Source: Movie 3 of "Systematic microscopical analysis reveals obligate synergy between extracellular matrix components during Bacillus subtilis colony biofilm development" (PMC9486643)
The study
The authors use time-lapse confocal imaging to follow colony biofilms of B. subtilis NCIB 3610 and mutants lacking extracellular matrix genes, from deposition of the founding cells onwards.

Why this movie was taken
It belongs to the set covering the first hours on the agar. The strain lacks sipW, which encodes the signal peptidase that processes the matrix proteins TapA and TasA. A 1 µl drop was dried on MSgg agar and kept at 30 °C; drying leaves a dense rim of cells, the 'coffee ring', around the inoculated patch. About 20% of founding cells constitutively express GFP (shown in grey); the other 80% are unlabelled and dark, to give contrast. Single panel, 10x objective, field about 890 µm wide, one image every 10 min. Printed clock, time since deposition: 0h:30m to 10h:40m. Scale bar 100 µm.

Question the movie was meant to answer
How do sipW mutant cells grow and arrange themselves on the agar, inside and outside the inoculated patch, over the first hours after deposition?

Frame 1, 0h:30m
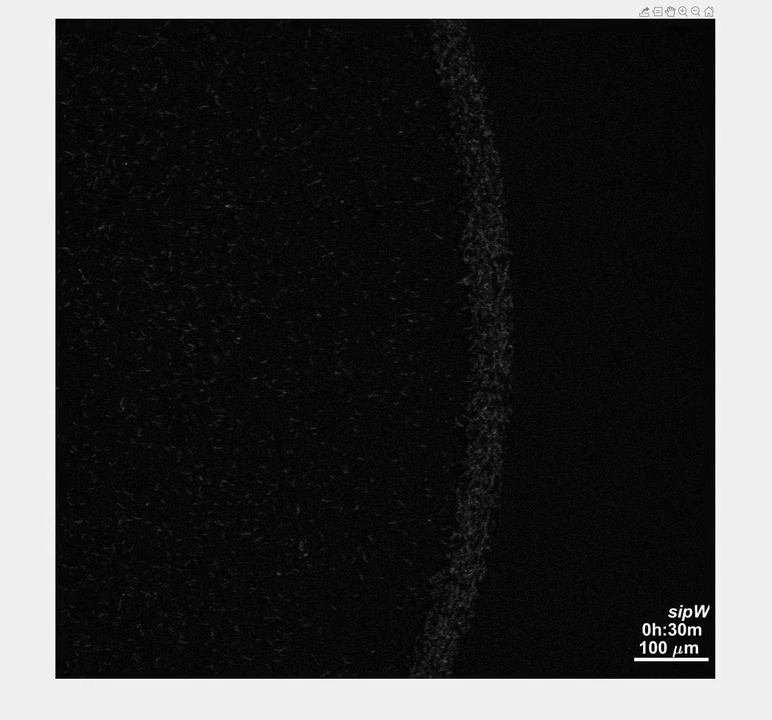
A *Bacillus subtilis* colony biofilm starts here as a dried drop of founder cells, which feed on the MSgg agar beneath them and must grow, divide and spread across it. In wild-type biofilms, known from other work, some cells stop swimming, stay joined as chains after division, and secrete a matrix of exopolysaccharide, TasA fibres and the hydrophobin-like protein BslA. SipW cleaves the signal peptides of TasA and its partner TapA, so this mutant should fail to build normal TasA fibres, while the other matrix components may still be made. The experiment asks which early steps of growth and arrangement still occur without that processing.

At 30 minutes the population still carries the pattern left by drying. Outward flow in the evaporating drop has packed founders into a rim roughly 50–60 µm wide, where labelled cells lie tangled together. Inside it, cells are scattered as separate short rods or perhaps short chains, with bare agar or unlabelled sisters between them. They lean toward the patch's radius: just over half lie within 30° of it, where a third would be expected by chance, probably because the same flow turned them as they settled. Because only about one founder in five makes GFP, true density is about five times what shows. No labelled cells lie beyond the rim, so outward colonisation has not visibly begun. GFP is constitutive, so it reports where cells and their descendants are, not matrix production.

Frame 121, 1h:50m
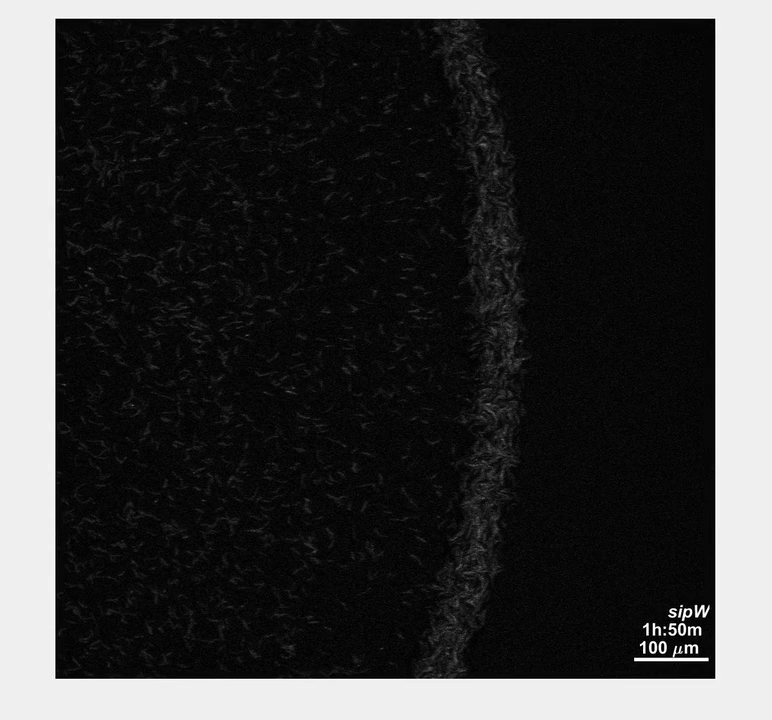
The sipW mutant cells have resumed growth, and their descendants are staying in line rather than dispersing. Inside the patch, the short rods have lengthened gradually into strands very roughly twice as long, some of them bent or lying side by side, without moving far from where they landed. Growth by elongation and division with daughters left attached would produce this, though septa are not resolved here, so filamentous single cells remain possible. In other work, *B. subtilis* chaining follows repression of the autolysins that split daughters, a step that should not require SipW.

In the rim, crowded cells now form longer, wavy strands in small aligned groups, and the GFP signal is denser, consistent with added biomass. Neighbours probably block straight extension, so growing chains bend and align. The outer edge is more ragged and perhaps several micrometres wider, but the whole rim also shifts with field drift. No strand has clearly invaded the bare agar, so growth is still mostly local filling.

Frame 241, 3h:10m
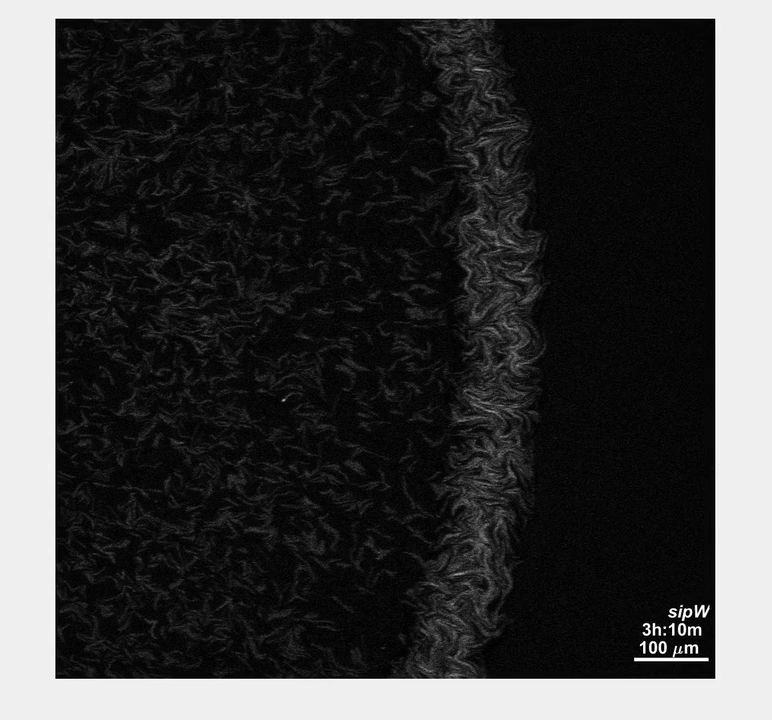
The rim's chains keep lengthening in a crowded space, and they buckle into folds while pushing the rim wider. Over 80 minutes it expands from about 70 to 110 µm, mostly after 2h:10m, as exponential growth would produce. The outer margin gains about 20 µm and the inner margin about 10 µm, so this is true widening rather than drift. Neighbouring strands fold together into aligned, wavy bundles, probably because each chain lengthens along its whole length while its neighbours and agar friction hold it in place. In other work, friction along a growing *B. subtilis* chain builds up compression until the chain buckles locally (PMC6533293). The tangle also gains a direction: strands that showed little preference at 1h:50m now run more across the rim than along it, the way in which both margins are free to move. At the outer margin some strands bow outward as loops rather than pointing out as free tips, so the front advances as a coherent edge, with no visible breakaway cells.

Inside the patch, strands continue to lengthen, bend and gather into small side-by-side clusters, but gaps remain, especially just behind the rim. With more room, they buckle less tightly. Chain-like growth, alignment and folding therefore occur in this mutant, suggesting that SipW-processed TasA and TapA are dispensable for these early steps.

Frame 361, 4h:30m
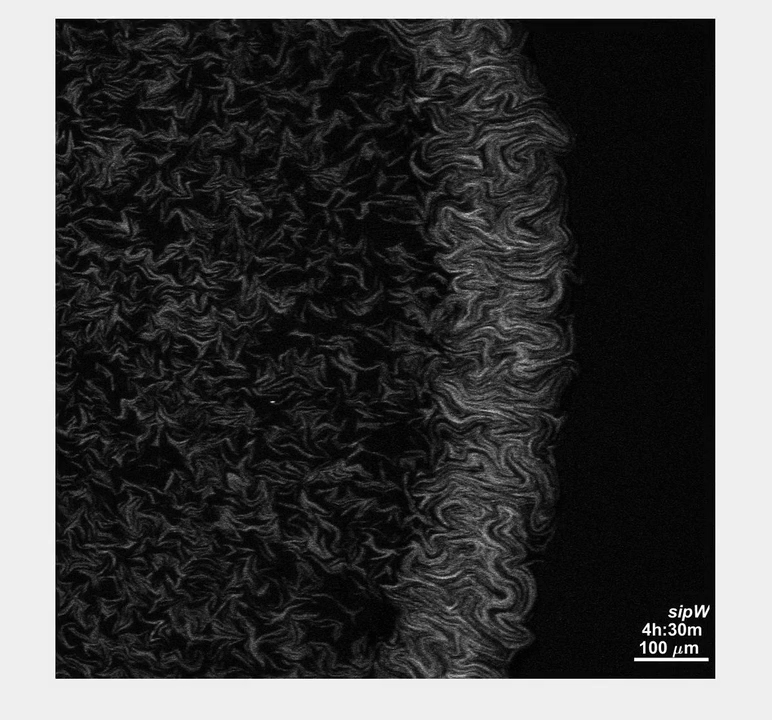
The rim keeps widening by growing throughout its mass, reaching roughly 175–185 µm, about 1.6-fold in 80 minutes and a similar proportional gain to the previous interval. This fits sustained, roughly exponential growth, although layering could hide part of the true cell increase. Both margins advance, outward onto bare agar and inward toward the patch.

Folds recognisable at 3h:10m persist and enlarge, so cells probably stay held in their chains and bundles instead of swimming or mixing. The folds are stretched mainly across the rim, and many strands now run in that direction, probably because neighbours block expansion along the rim while its two sides are free. At the front, pushed-out loops still dominate, with an occasional short tip protruding but no detached cells.

Inside the patch, the separate strands have become thicker, kinked bundles, so buckling is now clear there too. Their clusters are closing the gaps, though dark pockets remain behind the rim. Ordered bundles therefore keep building without SipW.

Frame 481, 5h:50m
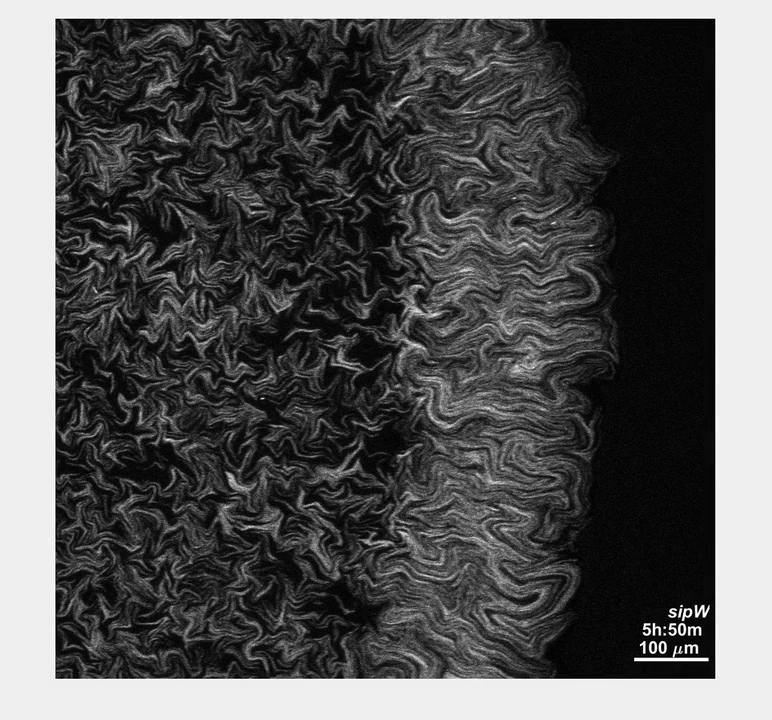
The rim is still growing through its thickness, but its strands spread most near the front. It reaches about 265–285 µm, roughly 1.5-fold in 80 minutes. Strands in the outermost 40–50 µm spread apart about 1.5- to 1.6-fold along the direction of advance, those in the middle about 1.3-fold, and those near the inner margin only about 1.1-fold. The front gains about 50 µm of bare agar, while strands at the inner margin move only about 20 µm toward the patch, probably because growing cells there resist invasion. The rest of the widening comes from patch strands filling in and being pressed together against that margin: the zone just behind it shrinks to about two thirds of its earlier depth.

Individual hairpin folds can be followed through the interval, lengthening across the rim, so bundles remain coherent rather than mixing. The front is becoming lobed: neighbouring bundle groups advance unequally and leave notches between them, yet rounded loops still lead and no cells visibly detach.

Inside the patch, strands have sharpened into zigzags and star-like clusters that fill more agar. GFP signal there has been doubling about every 70–75 minutes since about 2h, so growth is still close to exponential, and the brightest kinks may be stacking or tilting cells. Gaps persist, though some may hold unlabelled sisters.

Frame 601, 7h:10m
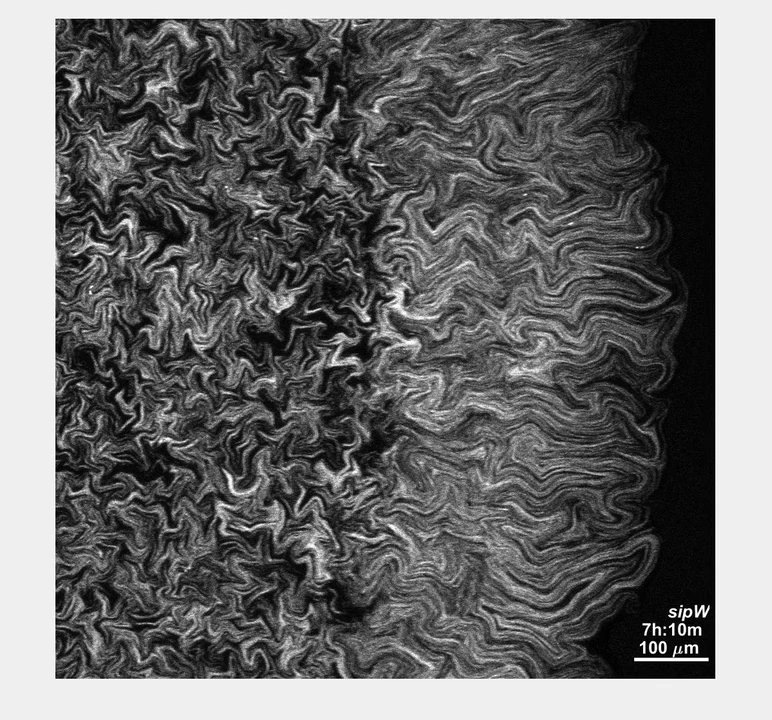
The rim's widening is now concentrated in its outer part. Its width grows from about 275 to 380 µm, roughly 1.4-fold, with the front advancing about 85–90 µm and gathering speed to about 1.2 µm per minute, while the inner margin pushes back only about 20 µm. A bright kink within the rim barely moves. Strands in the outer 100 µm spread about 1.6-fold along the direction of advance; those in the inner half spread only about 1.2-fold, slightly less than before. The contrast seen at 5h:50m has therefore sharpened. Growth is also slowing in the patch, where GFP signal now needs about 100 minutes to double instead of 70–75. Crowded inner cells may be short of nutrients, or may be adding cells above the imaged plane; a single view cannot separate these.

At the front, a rounded hairpin sharpens into a long, pointed fold, probably squeezed from the sides as it lengthens. Swelling neighbours nearly close the notch below it, and no cells visibly break away.

Inside the patch, bundles thicken in place and gaps shrink, especially behind the rim, where brighter kinks suggest compression or layering. Bundles therefore remain cohesive without SipW.

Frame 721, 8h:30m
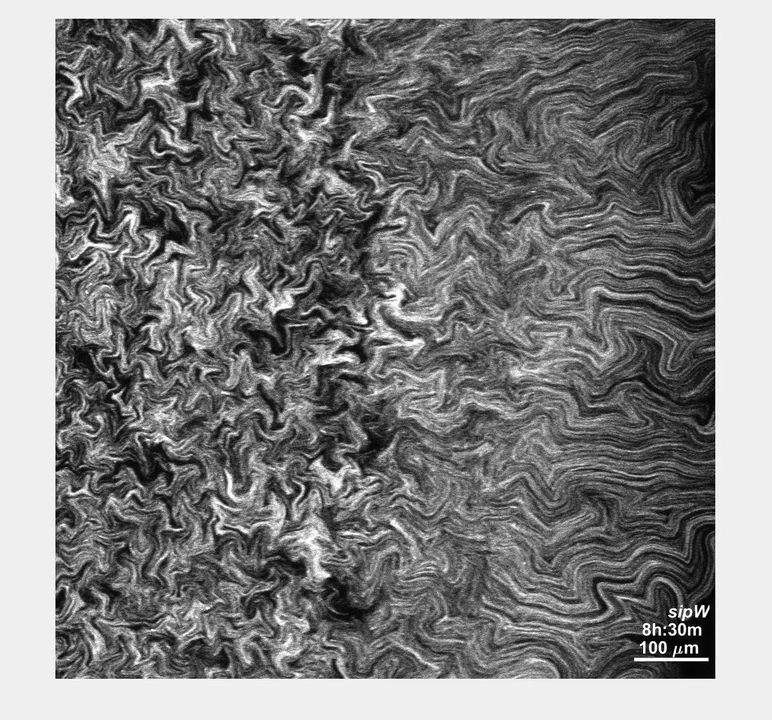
The outer rim keeps pushing onto bare agar, while chain elongation dies away behind it. The tip of the lower hairpin advances about 75 µm in the first 50 minutes, roughly 1.5 µm per minute versus about 1.1 before. Most of the front then leaves the field, so full rim width can no longer be measured. Strands near the front lengthen about 1.3- to 1.4-fold in 40 minutes, but those in the inner rim by less than a tenth, and bright kinks there barely move.

From about 7h:30m the hairpin's lower limb, only gently wavy before, kinks and then buckles into large secondary folds, some bulging into the open notch beside it by 7h:50m. Continued elongation under agar drag and neighbour pressure probably compresses it along its length. Many nearby strands instead stay long and nearly straight, so loading is uneven. The limb folds without visibly breaking, showing that the bundle tolerates sharp bending without SipW-processed TasA and TapA.

Inside the patch, gaps shrink and brighten with little displacement, blurring its border with the rim. Its GFP signal rises about 40% in this interval, well short of doubling, so cells there are either growing more slowly or stacking out of the imaged plane.

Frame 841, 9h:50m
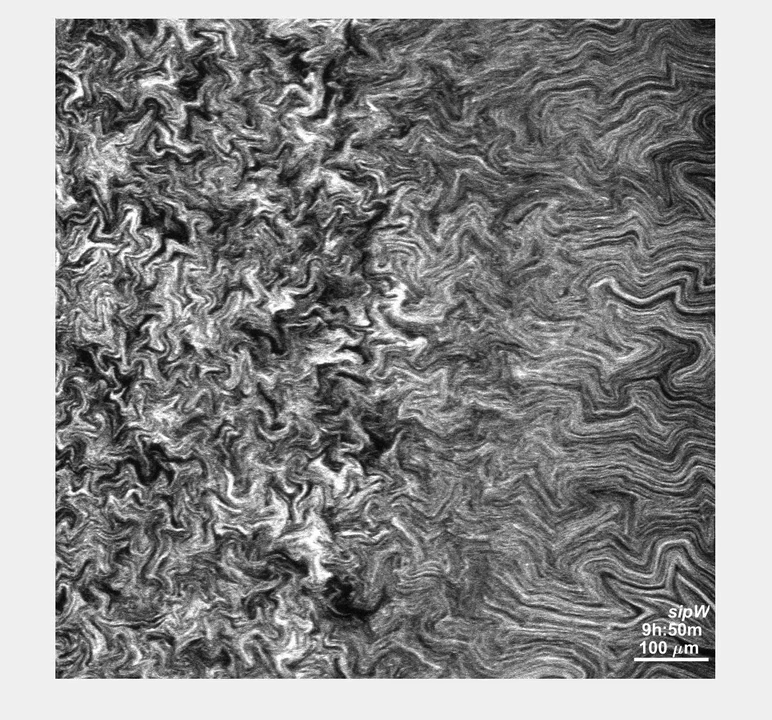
The chains behind the advancing front are still elongating, but more slowly, and buckling now spreads through strands that had stayed straight. In this outer region strands lengthen about 1.2-fold in 40 minutes, compared with nearly 1.4-fold at 7h:10m, and part of that length goes into folds. On the hairpin's folded limb, the rounded bends steepen and narrow into pointed chevrons, mostly by 9h:20m. Their corners creep outward only about 25–50 µm in 80 minutes, well below the 1.5 µm per minute measured earlier at the front. The straight outer strands gain waves and kinks in register with their neighbours, so bundles bend together. The uneven loading I described at 8h:30m was therefore at least partly a difference in timing.

This region now lies behind the front, so its slower movement reflects slower growth as well as, probably, confinement by cells ahead and agar drag. The front itself is out of view. In the inner rim, strands have stopped lengthening measurably and GFP signal is flat, while in the patch it rises only about 14%; kinks and clusters barely move in either. A finer, lower-contrast texture in the inner rim could still mean added layers, since depth is unresolved. Even at sharp corners, bundles show no obvious breaks without SipW processing.

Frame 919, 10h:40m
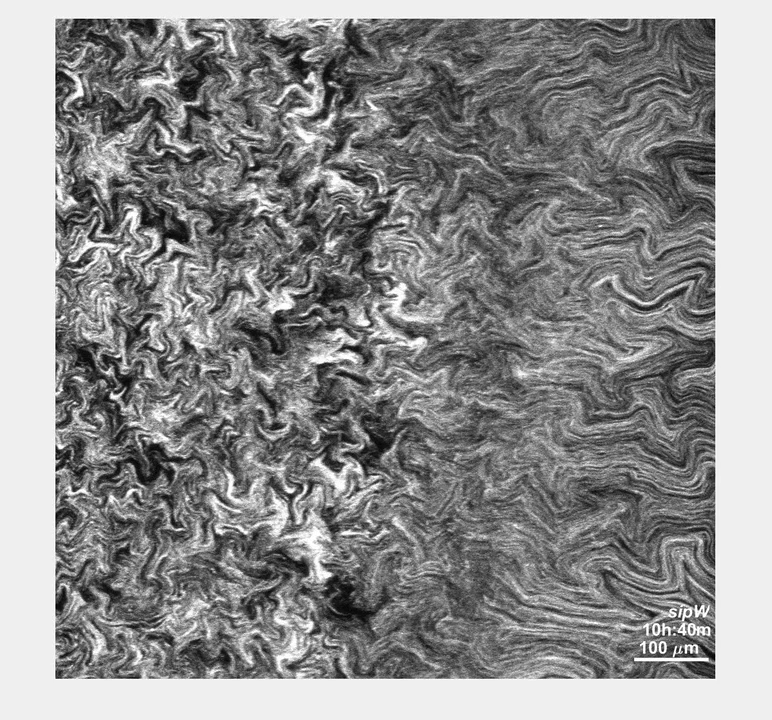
The outer-rim chains are still elongating, but slowly: about 1.15-fold in 40 minutes, split between a little outward movement and steeper folds. On the hairpin's buckled limb, the corners creep by perhaps 5–20 µm while the fold between them grows steeper and more box-like. Nearby bundles that were already waved deepen their troughs together. One rounded loop farther out moves forward by about 20 µm while its sides pinch together, so confinement is strong but incomplete.

The patch and inner rim hold nearly the same pattern. Strands there no longer lengthen measurably, and GFP signal gains only a few per cent in the patch and nothing in the inner rim. Cells in the imaged plane have therefore almost stopped adding mass, perhaps because nutrients beneath them are depleted; layers above that plane could still be growing unseen. The arrest has moved outward through the rim, leaving growth nearest the front.

Across the movie, the sipW mutant forms cohesive chain-like bundles that fold locally inside the patch and fan outward from the rim. The companion wild-type movie shows the same sequence with a somewhat faster front, so SipW-processed TasA and TapA are not needed for this early architecture, though they may help it spread.

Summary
The *sipW* mutant colony expands by cell elongation and division, with descendants probably kept in chains, though septa are not resolved. At 0h:30m, drying has left separate short cells, biased toward the patch's radius, inside a dense rim 50–60 µm wide. By 1h:50m these have become longer strands, with little change in strand number. By 3h:10m the crowded rim strands fold into aligned bundles that run mostly across the rim, probably because neighbours and agar drag resist their lengthening. The rim reaches about 110 µm at 3h:10m, 180 µm at 4h:30m, 275 µm at 5h:50m and 380 µm at 7h:10m, advancing faster onto bare agar than into the patch. Spreading is always strongest near the front, and from 5h:50m it fades in the inner half. Most of the front leaves view before 8h:30m, while bundles behind it buckle, from about 7h:30m. Patch strands form zigzag clusters that fill most gaps nearly in place; their GFP signal doubles every 70–75 minutes until about 5h, then slows and almost levels off after 9h. By 10h:40m only the outermost strands in view still lengthen, slowly.

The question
The movie answers the question clearly for arrangement up to about 7h:10m, and partly afterwards. Inside the patch, scattered cells (0h:30m) become short strands (3h:10m), then kinked, locally oriented clusters (5h:50m) that nearly fill the surface (8h:30m). Outside, growth from the rim carries folded, aligned bundles outward as a lobed, coherent front (3h:10m to 7h:10m), with no visible breakaway cells. Later behaviour of the front, vertical growth and true cell number remain unresolved. The companion wild-type movie passes through the same stages with similar patch growth, but its front covers about 245 µm between 1h:50m and 7h:10m, against about 200 µm here. SipW-processed TasA and TapA are therefore not required for this early bundled architecture; whether their loss slows spreading needs replicates, since this compares one movie of each. In other work, exopolysaccharide is essential for such bundles, whereas loss of TasA leaves smaller, more folded loops and less expansion (PMC4403855).

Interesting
1. Growth arrest appears to move outward. Inner-rim strands lengthen about 1.2-fold per 40 minutes until about 6h:30m but not measurably after 8h:30m, when their GFP signal is also flat; outer strands slow later. I am fairly sure of the pattern in this plane, not its cause. Nutrient depletion could stop inner cells, or growth could move into layers above. Z-stacks with a growth-rate reporter, at different agar nutrient levels, would separate these.

2. The long hairpin advances about 1.5 µm per minute, then its lower limb buckles from about 7h:30m, with no obvious break. This suggests that compression builds in lengthening bundles and that other links, perhaps exopolysaccharide or unseparated chains, hold them. The buckling is clear; its mechanics are a guess, though friction-driven buckling is known for single growing chains (PMC6533293). Changing agar stiffness, adding *eps* or autolysin mutations, and membrane staining would test it.

3. Dark pockets behind the original rim shrink but persist to 10h:40m. Drying may have left few founders there, so early placement shapes later structure, or unlabelled families may fill them. I am confident they persist, unsure whether they are empty. Labelling the other founders with a second fluorescent protein would show.

